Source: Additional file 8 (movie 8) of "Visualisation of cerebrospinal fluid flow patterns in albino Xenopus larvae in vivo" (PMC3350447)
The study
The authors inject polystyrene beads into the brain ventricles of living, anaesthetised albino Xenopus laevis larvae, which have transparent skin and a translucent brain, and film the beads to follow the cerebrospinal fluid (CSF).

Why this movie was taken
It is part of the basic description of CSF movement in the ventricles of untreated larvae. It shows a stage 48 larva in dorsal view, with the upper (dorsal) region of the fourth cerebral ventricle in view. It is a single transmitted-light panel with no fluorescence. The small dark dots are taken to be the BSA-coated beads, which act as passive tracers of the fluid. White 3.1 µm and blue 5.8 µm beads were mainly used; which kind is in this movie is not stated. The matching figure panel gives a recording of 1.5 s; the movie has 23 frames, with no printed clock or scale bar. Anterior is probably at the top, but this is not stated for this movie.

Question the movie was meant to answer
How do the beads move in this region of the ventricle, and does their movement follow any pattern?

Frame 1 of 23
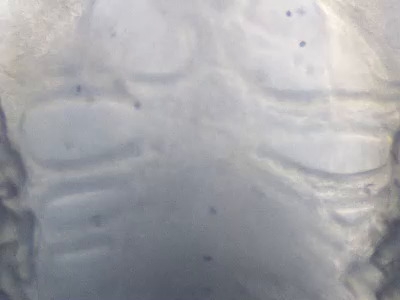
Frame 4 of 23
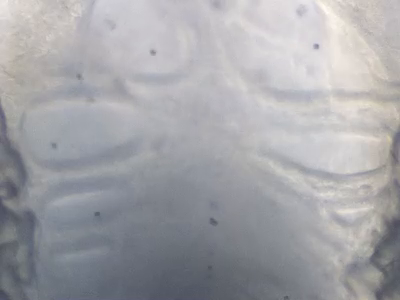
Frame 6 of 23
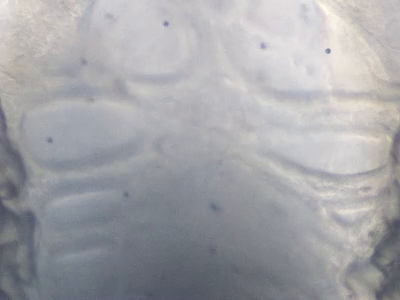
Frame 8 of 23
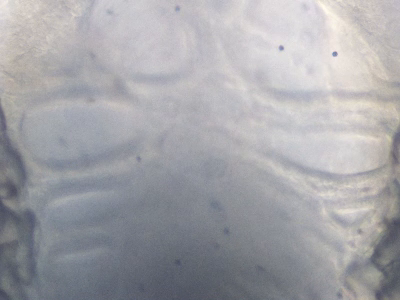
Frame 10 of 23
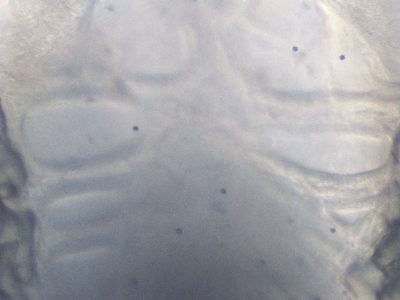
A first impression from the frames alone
Midline beads slow by shrinking steps, then defocus almost in place, as at a stagnation zone with vertical outflow. Seen: the midline bead or pair (frames 1-9), a bead just left of it (8-13) and a later pair in that second lane (15-21) all take progressively shorter forward steps and almost halt at a similar antero-posterior level. Two then blur over several frames with little lateral shift. Established: beads this small have negligible inertia, so slowing reports the fluid or contact with tissue. Inference: roughly proportional shortening is expected on approach to a stagnation point, and blurring in place suggests the fluid leaves the plane vertically. This gives a specific geometry for where the dorsal stream may feed the deeper backward flow.

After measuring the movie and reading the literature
Midline beads slow and blur, not one point
In the hindbrain ventricle of one frog larva, 7 of 13 followed beads riding forward near the roof slowed sharply and dropped out of focus, at scattered places rather than at one stall point, which fits fluid passing between the upper forward stream and the deeper backward stream, although its vertical movement was never measured.

Two limits come first. Vertical motion cannot be measured here: there is no depth stack or defocus calibration. And the backward drift I first read in halted beads is no better than chance, because following random spots the same way gives 4 px or more of backward drift in 39% of cases.

Cilia on the hindbrain roof drive fluid forward in larval Xenopus (established; PMC3848805), over a backward, outward stream in the source paper. The first reader saw beads slow and blur in the midline and proposed a stagnation zone with vertical outflow.

The slowing and blurring are real. With no frame drift, the midline pair falls from 17 to 1 px per frame, the left bead from 18 to 2, the later pair from 28 to 0.4. Images pale and mostly widen while integrated darkness is roughly kept, as defocus predicts. By one fixed rule, 7 of 13 hand-followed tracks slow and fade; two that look similar fail it and four do not halt. The rule finds 0 of 38 tracks in movie 9, 2 of 151 in movie 6 and 1 of 83 in movie 7, though those were linked automatically.

A single stagnation point does not fit. Halts lie at y 155 to 245, three of these levels in one column, and another bead slows at 128. Three beads pass the pair's halt site at 19-29 px per frame, one of them while the pair is stopped. Near-exponential shortening is clear in 2 of 6 beads. Forward-axis strain is about zero when passing beads are included; convergence in the upper plane is lateral (-0.059 to -0.098 per frame, negative in every leave-one-out run).

Exchange between layers spread along the midline is the best reading, at about 60%. At lower focus, flow runs backward under 7 of 7 halt sites and diverges (+0.067). There, 12 of 14 midline tracks start slowly, against 1 of 13 elsewhere, but faint starts are not specific to the midline (p = 0.38). Downward direction is inferred from continuity. Exit upward and wall contact remain possible.

The paper reports wall upwelling, dorsal convergence and ventral divergence; Fig 3i draws the tracks without comment on halting or blur. PMC6470164 already shows a closed circular field in the posterior hindbrain midline, so vertical exchange is expected. What is left is the scatter of halts in one larva over 1.5 s. A fast z-stack would decide; beads fixed in depth, or rising, would refute it.

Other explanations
1. One in-plane stagnation point (reader's reading): for, near-exponential L and P; A and Z halt together. Against, halts about 90-117 px apart, three fast beads through A's site, antero-posterior strain about zero once passing beads are included. About 10%.

2. Contact with roof or tissue, or adhesion: for, negligible inertia makes wall drag natural, and reversal is unproven, so my earlier drift argument is weaker. Against, Z and A fade within frames without staying, P still moves left 2-3 px/frame by Gaussian fit, and beads run fast near the ciliated roof (PMC3848805). About 12%.

3. Exit upward rather than downward: not excluded by defocus. Against, backward flow below the halt sites and convergence above with divergence below; both indirect. About 12%.

4. Tracking, compression or background artefact: a median background erases slow beads and leaves a ghost near (215,205). Raw crops still show blur, and the same fit finds sharpening in R and F. About 6%.

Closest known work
PMC6470164 (opened) is nearest: OCT of Xenopus tadpoles in the mid-sagittal plane shows FF5, the largest and fastest field, a counterclockwise circular flow in the posterior fourth ventricle, posterior at its ventral side, with oppositely polarised FF4 in front. Same: a closed dorso-ventral cell, so vertical exchange is expected. Differs: stage 45, endogenous particles, sagittal view. Left as new: only the scattered halt positions in dorsal view.

PMC7731788 (opened): same fields, fastest in the caudal fourth ventricle, multiciliated roof.

PMC3848805 (opened): roof-layer beads go caudal to rostral at 401+-100 um/s; my rough value for 20 px/frame is 340 um/s.

PMC12344991 (opened): zebrafish cilia models give vortices; different species.

PMC4915066, PMC9495466, PMC7017332: seen in search only. Miskevich 2010: cited by PMC6470164, not found.

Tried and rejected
Single halt level: rejected. Exponential law for all beads: clear in 2 of 6. Post-halt reversal and side drift as evidence: withdrawn after the random-start null (39% and 47%); M also drifts left where the lower flow is +1 px right. First divergence value (-0.125): replaced by -0.059 and -0.098 after adding beads N, Q, r2 and S. Low contrast at midline track starts in movie 9: not specific (p = 0.38). RGB and blur shape as depth sign: inconclusive. Median background: erases halted beads. Continuation of A after f10: merges with a blurred cloud from above, not counted.

